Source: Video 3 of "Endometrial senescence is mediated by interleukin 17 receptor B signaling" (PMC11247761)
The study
The authors examine what IL17RB, its ligand IL17B and the JNK pathway do in human endometrial epithelial cells, using a cell line and three-dimensional organoid cultures grown from tissue of hysterectomy patients.

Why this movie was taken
Dissociated endometrial cells were sorted by flow cytometry as epithelial (CD9+/CD10−) and split by IL17RB; this movie shows the IL17RB(−) cells, and a companion movie shows the IL17RB(+) cells. Cells were embedded in Matrigel in organoid expansion medium. Four labelled panels: control (top left), SP600125, a JNK inhibitor, 5 µM (top right), IL17B 100 ng/ml (bottom left), IL17B + SP600125 (bottom right). Images are greyscale, with no fluorescent marker shown. Printed clock 0h00m to 168h00m (7 days); 85 frames, so about 2 h per frame if evenly spaced. Scale bar 100 µm in each panel.

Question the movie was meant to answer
How do single IL17RB(−) cells behave over seven days in Matrigel, and does their behaviour differ, or not, between the four conditions?

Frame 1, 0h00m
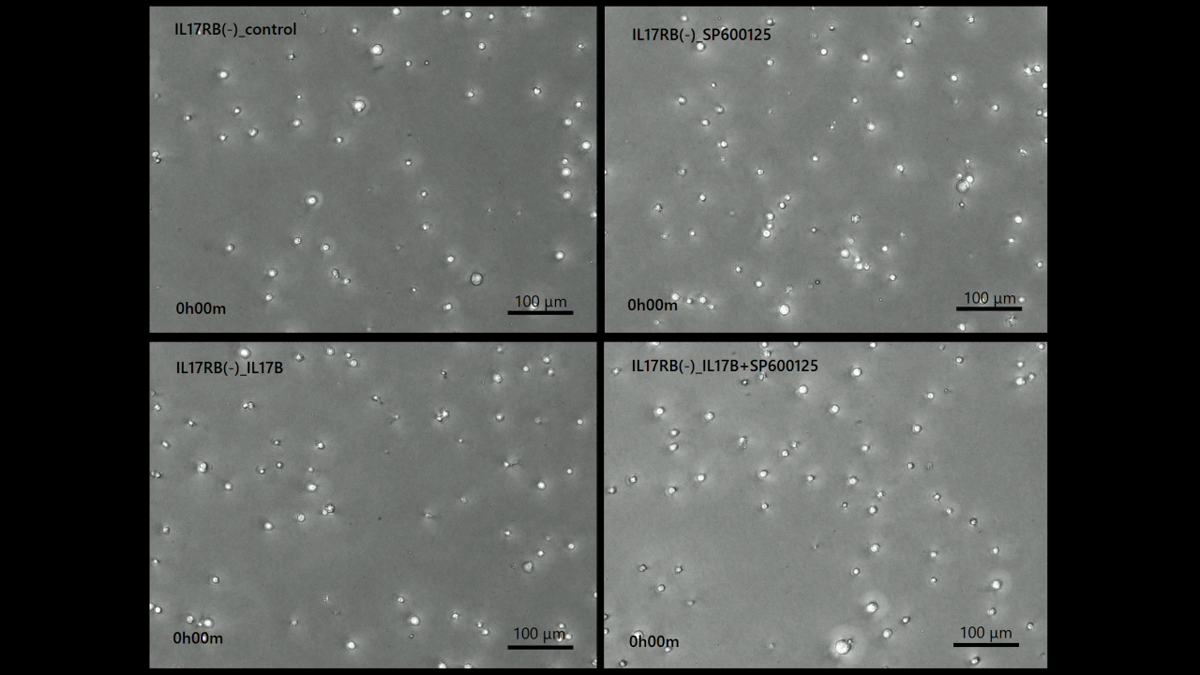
The cells here are human endometrial epithelial cells, the lineage that lines the uterine cavity and its glands, reduced to single cells and sorted for lacking surface IL17RB. In other work, a subset of such cells placed in Matrigel, a laminin-rich stand-in for basement membrane, with niche growth factors survives, divides, polarises and encloses a lumen, forming a gland-like organoid; many others stall or die after losing their neighbours and matrix.

IL17B is known to signal through IL17RB paired with IL17RA, so cells without the receptor should respond little to the ligand unless they regain it. JNK, however, also answers stress and other inputs, so SP600125 could change survival or growth without IL17RB, and it also has JNK-independent effects on other kinases (PMC4200863). The four conditions therefore test both intrinsic organoid-forming ability and receptor dependence.

At 0 h no organoid exists in any condition. Most cells are round, bright and roughly 10–15 µm across, having no spread shape or epithelial contacts; their smooth, refractile outlines suggest mostly intact membranes. A few dull, granular bodies up to about 20 µm across are fragments or cells damaged by dissociation and sorting; dullness alone cannot tell a dying cell from a swollen one that may recover. Some cells lie in small groups, notably with SP600125, so later clusters need not be clonal. Density looks broadly similar across conditions, and no treatment effect can be judged yet.

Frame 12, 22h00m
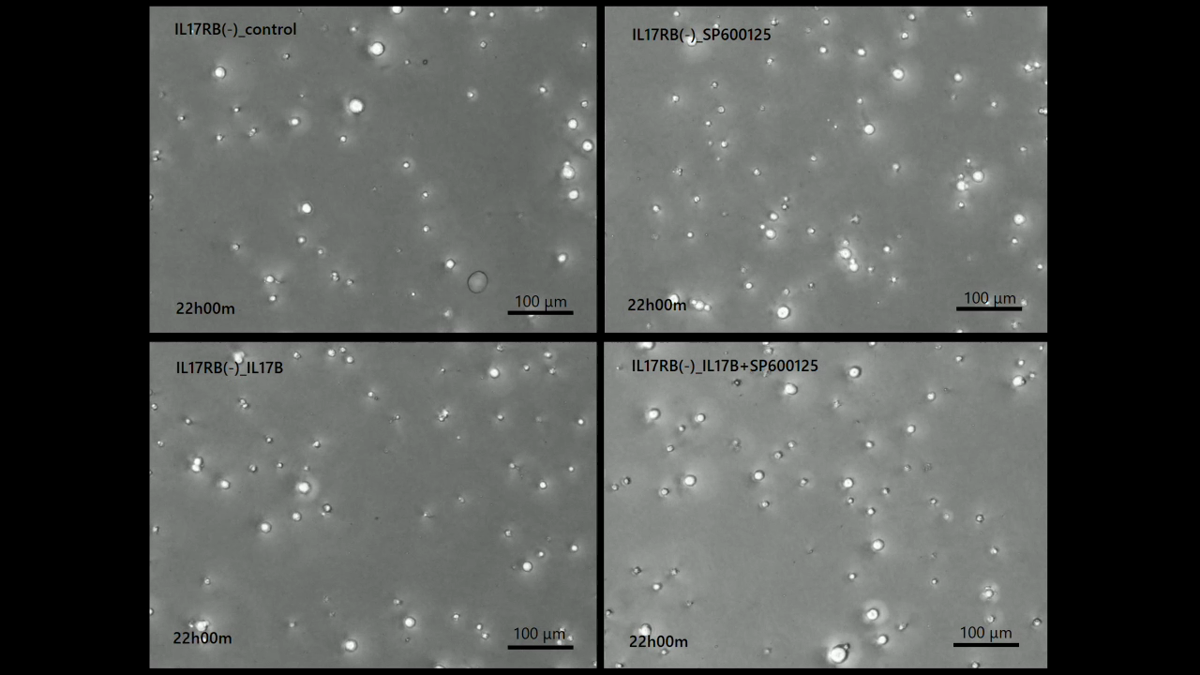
The cells are sorting into two fates: a minority is recovering and growing while many others shrink or stall. In every condition, some round cells have become larger and more refractile, several reaching about 15–20 µm, gradually and almost in place. They probably rebuild biomass before or during their first divisions; unresolved daughters packed into a smooth ball could look the same, and focus may exaggerate some size differences. Many neighbours have become smaller and duller, as expected of cells dying after loss of anchorage, though quiescence is possible.

Some damaged-looking cells recover. With IL17B, a dull, grainy body turns smooth and refractile by about 8 h. With SP600125, another swells to about 23 µm by 8–10 h, turns pale, then shrinks to a bright body of about 15 µm by 20 h, as a cell regaining volume control would.

In the control, one dull body has instead become a pale, thin-rimmed sphere roughly 30 µm across and is still swelling. It is probably a ballooned, dying cell rather than an organoid, since it shows no cellular wall, but the SP600125 case shows that such swelling can reverse.

Growing cells appear with or without IL17B or the JNK inhibitor, so early growth requires neither added ligand nor full JNK activity; no clear treatment effect is visible.

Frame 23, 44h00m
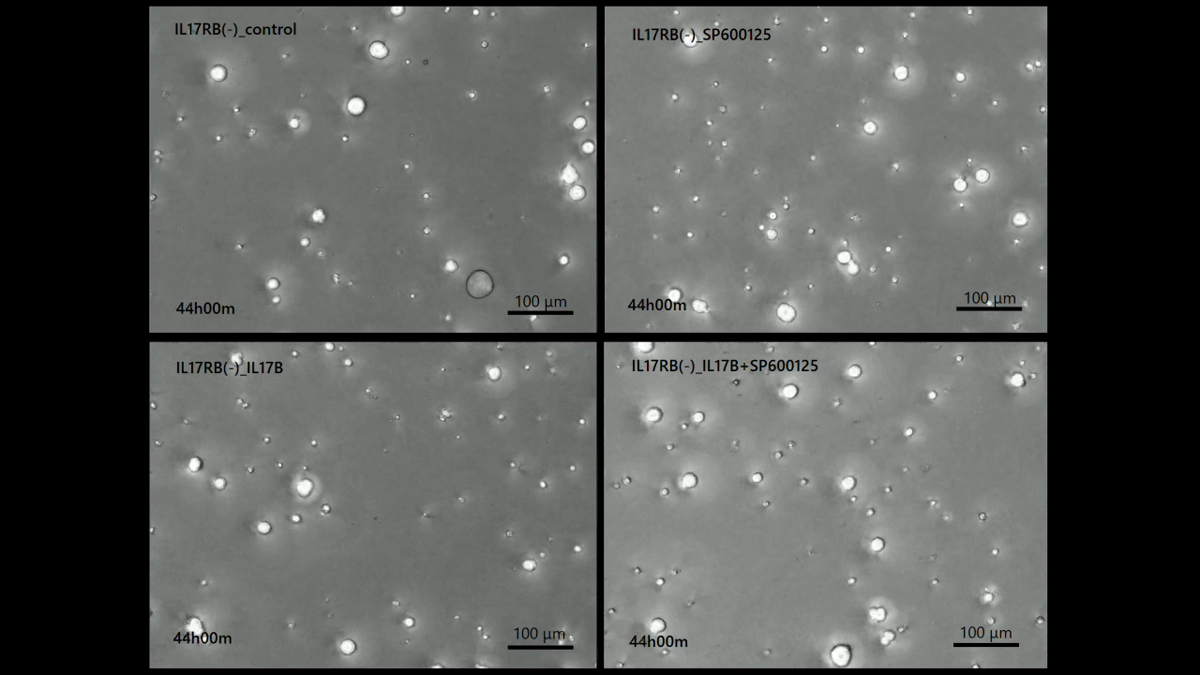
The growing minority has probably moved from recovery into multicellular growth. In all four conditions, the largest refractile bodies widen steadily from about 20 µm to 25–35 µm, roughly a doubling of volume or more, which favours proliferation over simple recovery of cell size. Early divisions may be showing as two-lobed stages: one SP600125 body is bean-shaped from about 26 to 34 h and round by 36 h, too long for a single cytokinesis but fitting two daughters that then flatten together and compact. An IL17B+SP600125 body is notched at 40 h and smooth at 44 h. Cell borders are unresolved, so compaction of touching cells could look the same. Most small cells stay small, so founders remain few, and no lumen is evident in the bright bodies.

In the control, one cell shifts slightly and becomes lumpy, and another turns angular, perhaps pushing into the matrix.

The control's pale sphere keeps swelling, to about 40 µm. Such sustained expansion weakens my dying-cell reading; a thin-walled, fluid-filled cyst is now also plausible.

Growth continues with or without ligand or inhibitor, with no clear treatment difference.

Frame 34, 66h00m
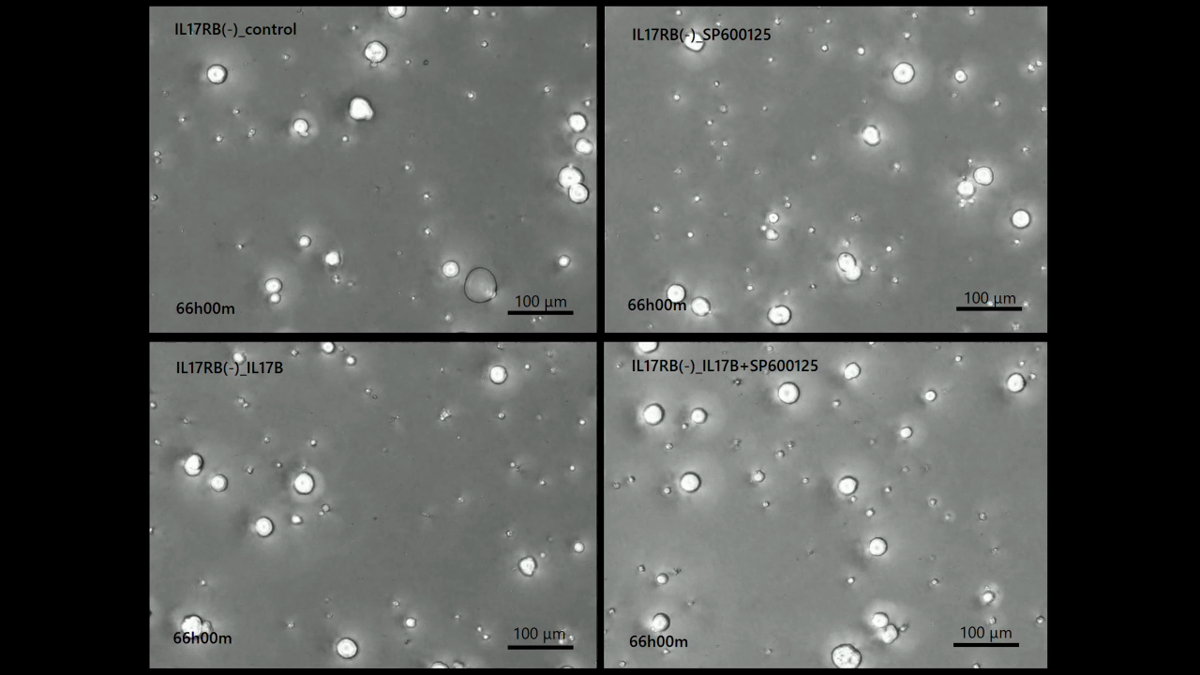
The surviving minority keeps proliferating and is starting to act as small multicellular clusters. Many bright bodies in all four conditions now measure about 30-35 µm, and one with IL17B+SP600125 reaches about 40 µm with a scalloped outline that suggests several cells. In the control, one smooth sphere becomes lobed, and an SP600125 sphere becomes notched, probably through uneven division or incomplete compaction.

Touching pairs flatten against each other without fully merging, so adhesion may add to clonal growth. One SP600125 cluster turns irregular from about 52 h, then rounds up beside small bodies, which could be shed, dying cells or old neighbours.

One control cell or small cluster travels roughly 70 µm past a neighbour, so motility is not absent. The angular control cell has rounded up, which weakens my idea that it was invading.

The pale sphere stretches to about 50-55 µm and loses its circular shape, suggesting a fluid-filled sac, though no cellular wall is resolved. Lumens remain unproven elsewhere, and no treatment difference is clear.

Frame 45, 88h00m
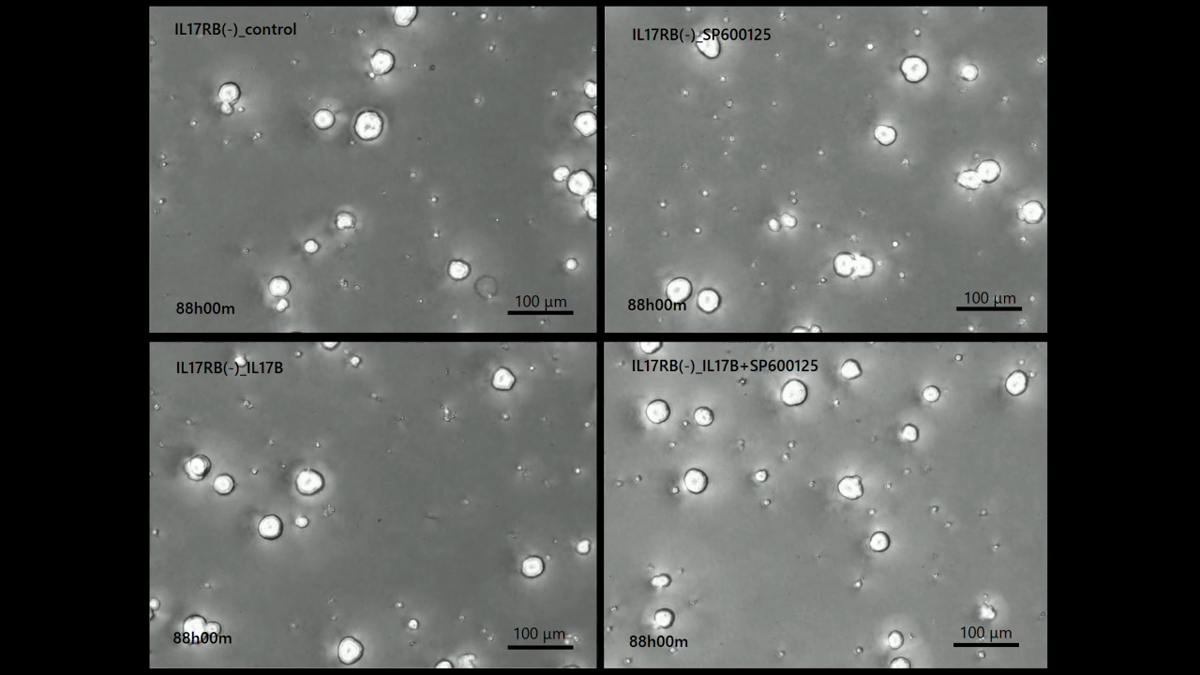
The surviving clusters keep enlarging while some of them rearrange. Smooth spheres that can be followed individually widen by about a fifth to a third, to roughly 30–40 µm, so most gain 1.6- to 2.5-fold in volume over these 22 h, as continuing division would produce. In the control, a lobed cluster rounds between 74 and 80 h into a sphere of about 40 µm, as cell adhesion and cortical tension would produce. Its central spot is not proof of a lumen, since optics could create it.

Some cells remain motile. One small control cluster becomes ragged, then travels roughly 60 µm, mostly after 80 h; the granules it moves away from were there before it arrived, so they are not evidence of shedding. Another control cluster puts out an elongated body at 84 h that is separate and round by 88 h, probably a cell escaping or being shed. With SP600125, one touching pair re-forms side by side and another closes up, so such contacts persist or form with JNK inhibited.

The pale sphere shrinks and loses its dark rim between 70 and 72 h, leaving a faint ring that does not reinflate. All four fields jump together at the same moment, as when the dish is handled, probably for fresh medium. A mechanical or osmotic jolt may therefore have burst a thin fluid-filled sac, so the timing says little about its own biology. No treatment difference is clear.

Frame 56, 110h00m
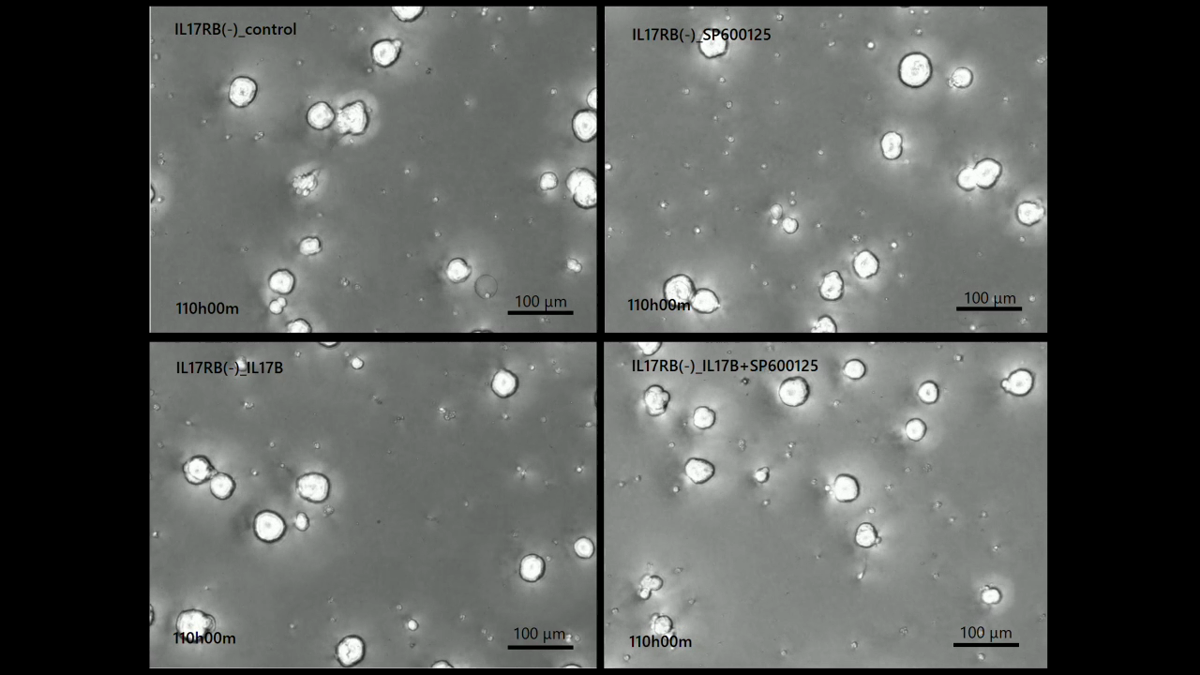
The surviving clusters are still growing, more slowly than before, and two behaviours are appearing: many smooth spheres simply hold together, while other clusters repeatedly loosen and re-compact, so these are unstable cell aggregates rather than settled epithelial cysts. The largest smooth spheres now reach about 45-50 µm, with SP600125 and with IL17B alone. In the control, the roughly 40 µm sphere turns grainy by 92 h and swells to about 50 µm, then becomes lobed against its neighbour by 110 h; uneven division, weakening adhesion or early cell death could each do this. With IL17B+SP600125, one cluster is lobed at 92-100 h and round by 110 h.

The ragged control cluster reverses course and travels about 65 µm after 102 h while becoming beaded. Such movement suggests active, blebbing cells, although they may be dying.

One touching SP600125 pair separates, so such contacts can be transient; another pair is coming together.

No lumen is convincing. Growth is seen in all four conditions; loosening is least obvious with IL17B alone, but one field cannot make that a treatment effect.

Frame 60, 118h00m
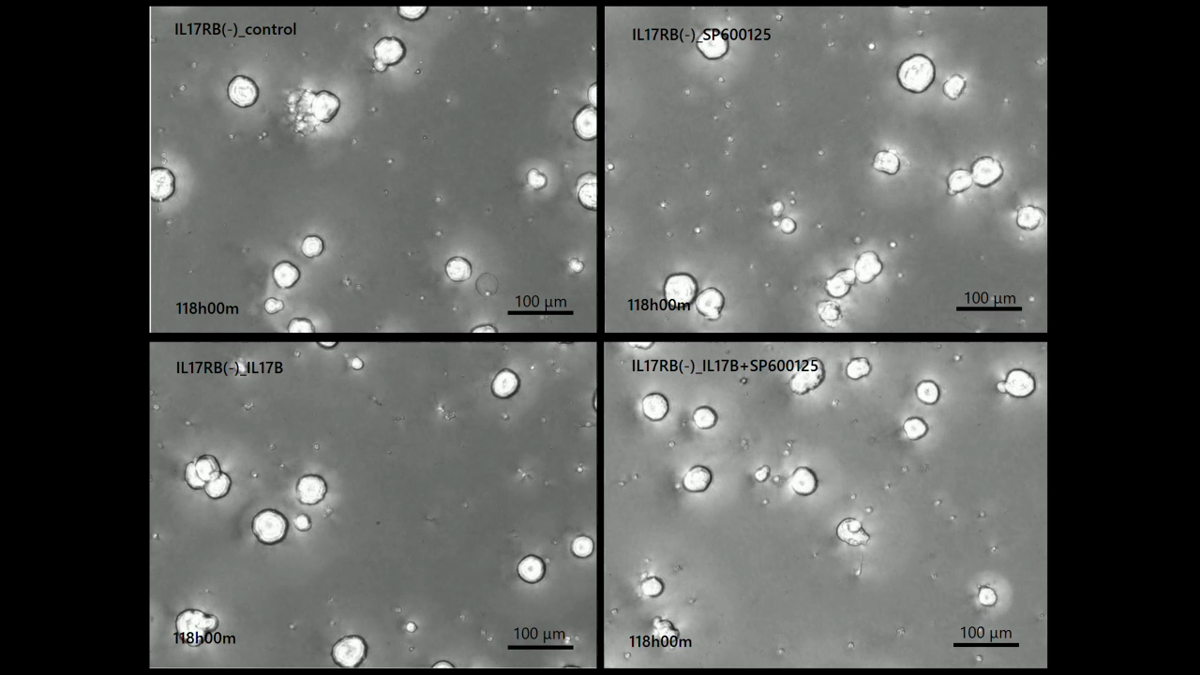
Compact clusters are now clearly motile, and encounters between them are reshaping the population. With IL17B+SP600125, one smooth, roughly 40 µm sphere moves steadily about 65 µm toward a small neighbour, which stays nearly still, so local gel drift is unlikely. That is about 8 µm/h, just below the 10–20 µm/h reported for migrating intestinal organoids in Matrigel (PMC6514079). Its cells probably pull on or degrade the Matrigel while remaining adherent, so intact clusters travel as well as ragged ones, and JNK inhibition does not abolish it.

In the control, the ragged cluster reaches the touching pair by 112 h as a pale, granular sheet. The pair's smooth member barely moves. Its grainy partner slips beneath it from 114 h and by 118 h lies on its other side, mingled with the newcomer in a mass of granules, so these two have probably joined while the smooth sphere stays separate; overlap in depth hides which cells survived.

With IL17B, one member of a touching pair opens into two lobes at 116–118 h. Two overlapping outlines were already visible in it, so stacked bodies are probably sliding apart rather than freshly divided cells. With SP600125, the largest sphere reaches about 55 µm while nearby clusters draw together. No convincing lumen or treatment difference has appeared.

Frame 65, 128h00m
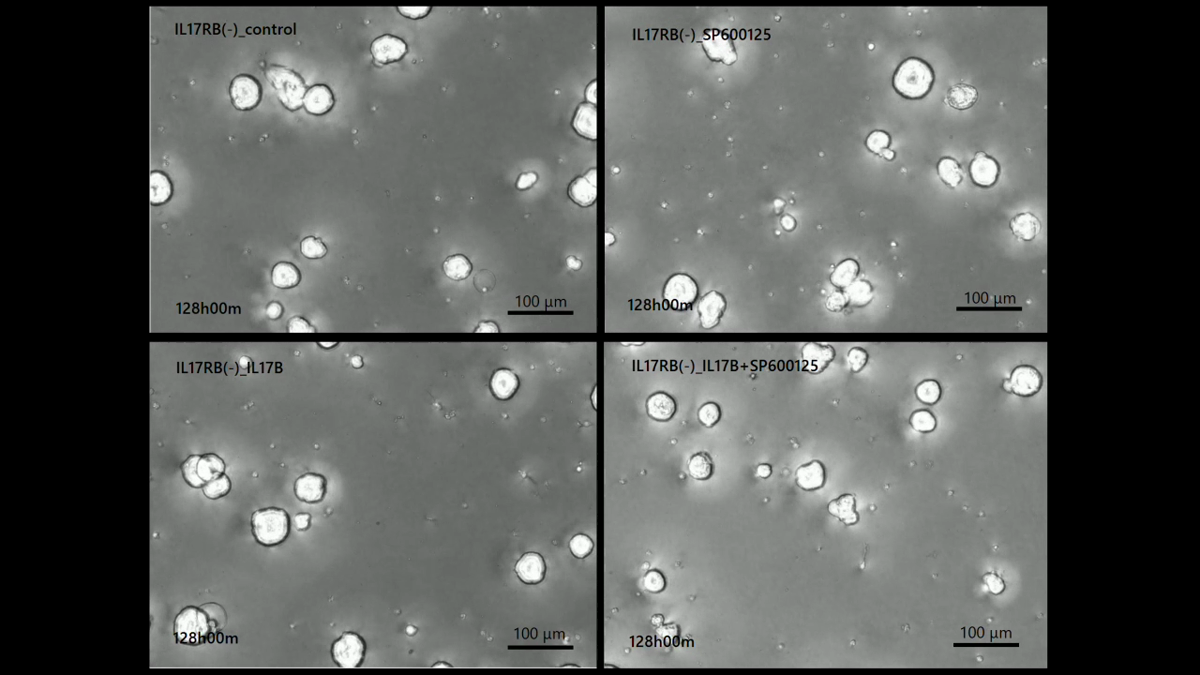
The clusters keep growing while they join, loosen and lose cells; some smooth spheres gain up to about half their volume in these 10 h. In the control, the granular mass formed from the ragged cluster and its grainy partner draws together into a cohesive, elongated body about 65 µm long by 128 h, between two smooth spheres and touching one of them. At least some of its granules were therefore probably blebs or loosely attached living cells.

With SP600125, a loose chain folds into a compact trio, probably through adhesion and traction, while the pair to its side pulls apart, so contacts both form and fail with JNK inhibited. With IL17B+SP600125, two spheres draw almost into contact and another cluster travels about 35 µm, becoming three-lobed.

With IL17B, a pale, thin-rimmed sphere swells at the margin of one cluster from about 122 h, where a smaller lobe had been, probably a ballooning, dying cell. The faint ring beside a control cluster is not a second case: it is the remnant of the sac that collapsed earlier. The largest IL17B sphere turns squarish, perhaps as cells bulge or divide unevenly.

Still no convincing lumen or treatment difference appears.

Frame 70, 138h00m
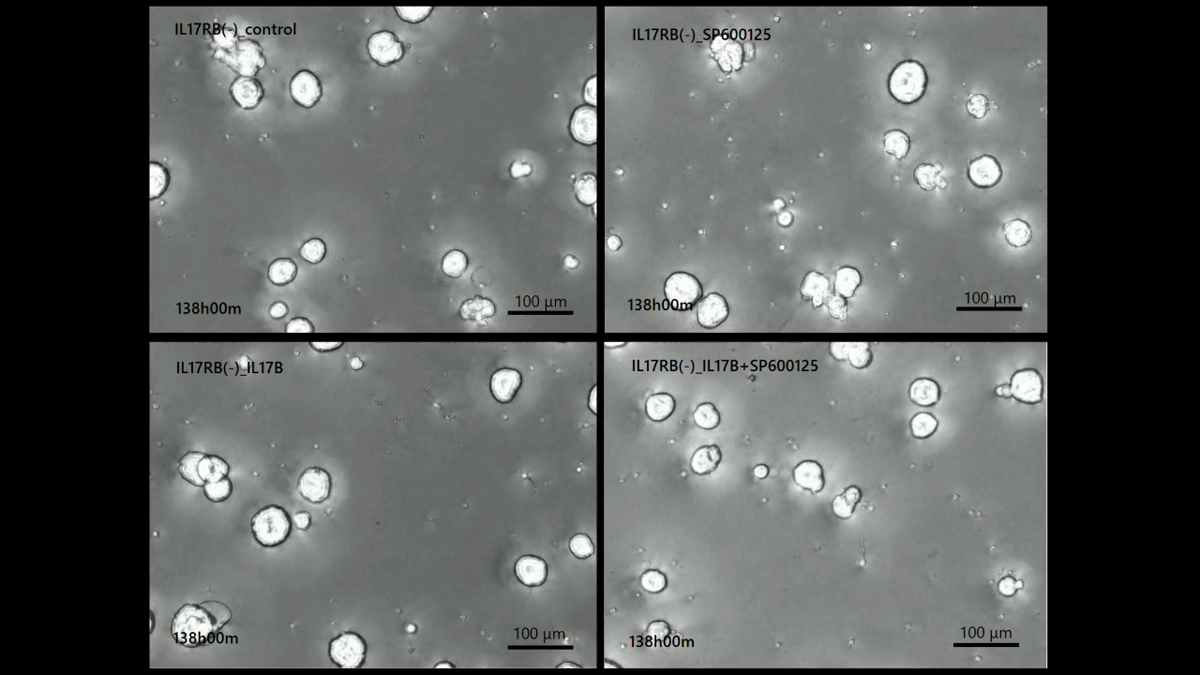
The clusters keep cycling between loose and compact states, and contact between neighbours rarely leads to lasting fusion. In the control, the ragged mass slips out from between the two smooth spheres from about 132 h, spreads again and moves roughly 85 µm. One sphere shifts partway into the vacated gap while the other stays put, which favours active traction over gel drift.

With SP600125, the compact trio stretches into a chain by 132 h, spreads raggedly, then resolves into three touching lobes by 138 h, so its earlier compaction was reversible. Small protrusions on two other clusters round up into their parent bodies, while one granular cluster shrinks after 132 h, probably through cell loss, although compaction could contribute.

With IL17B, the squarish sphere becomes round, weakening any lasting-bulge reading. With IL17B+SP600125, one cluster roughens and recompacts, while another extends a bud.

The largest spheres reach about 60 µm, without a resolved lumen or clear treatment difference.

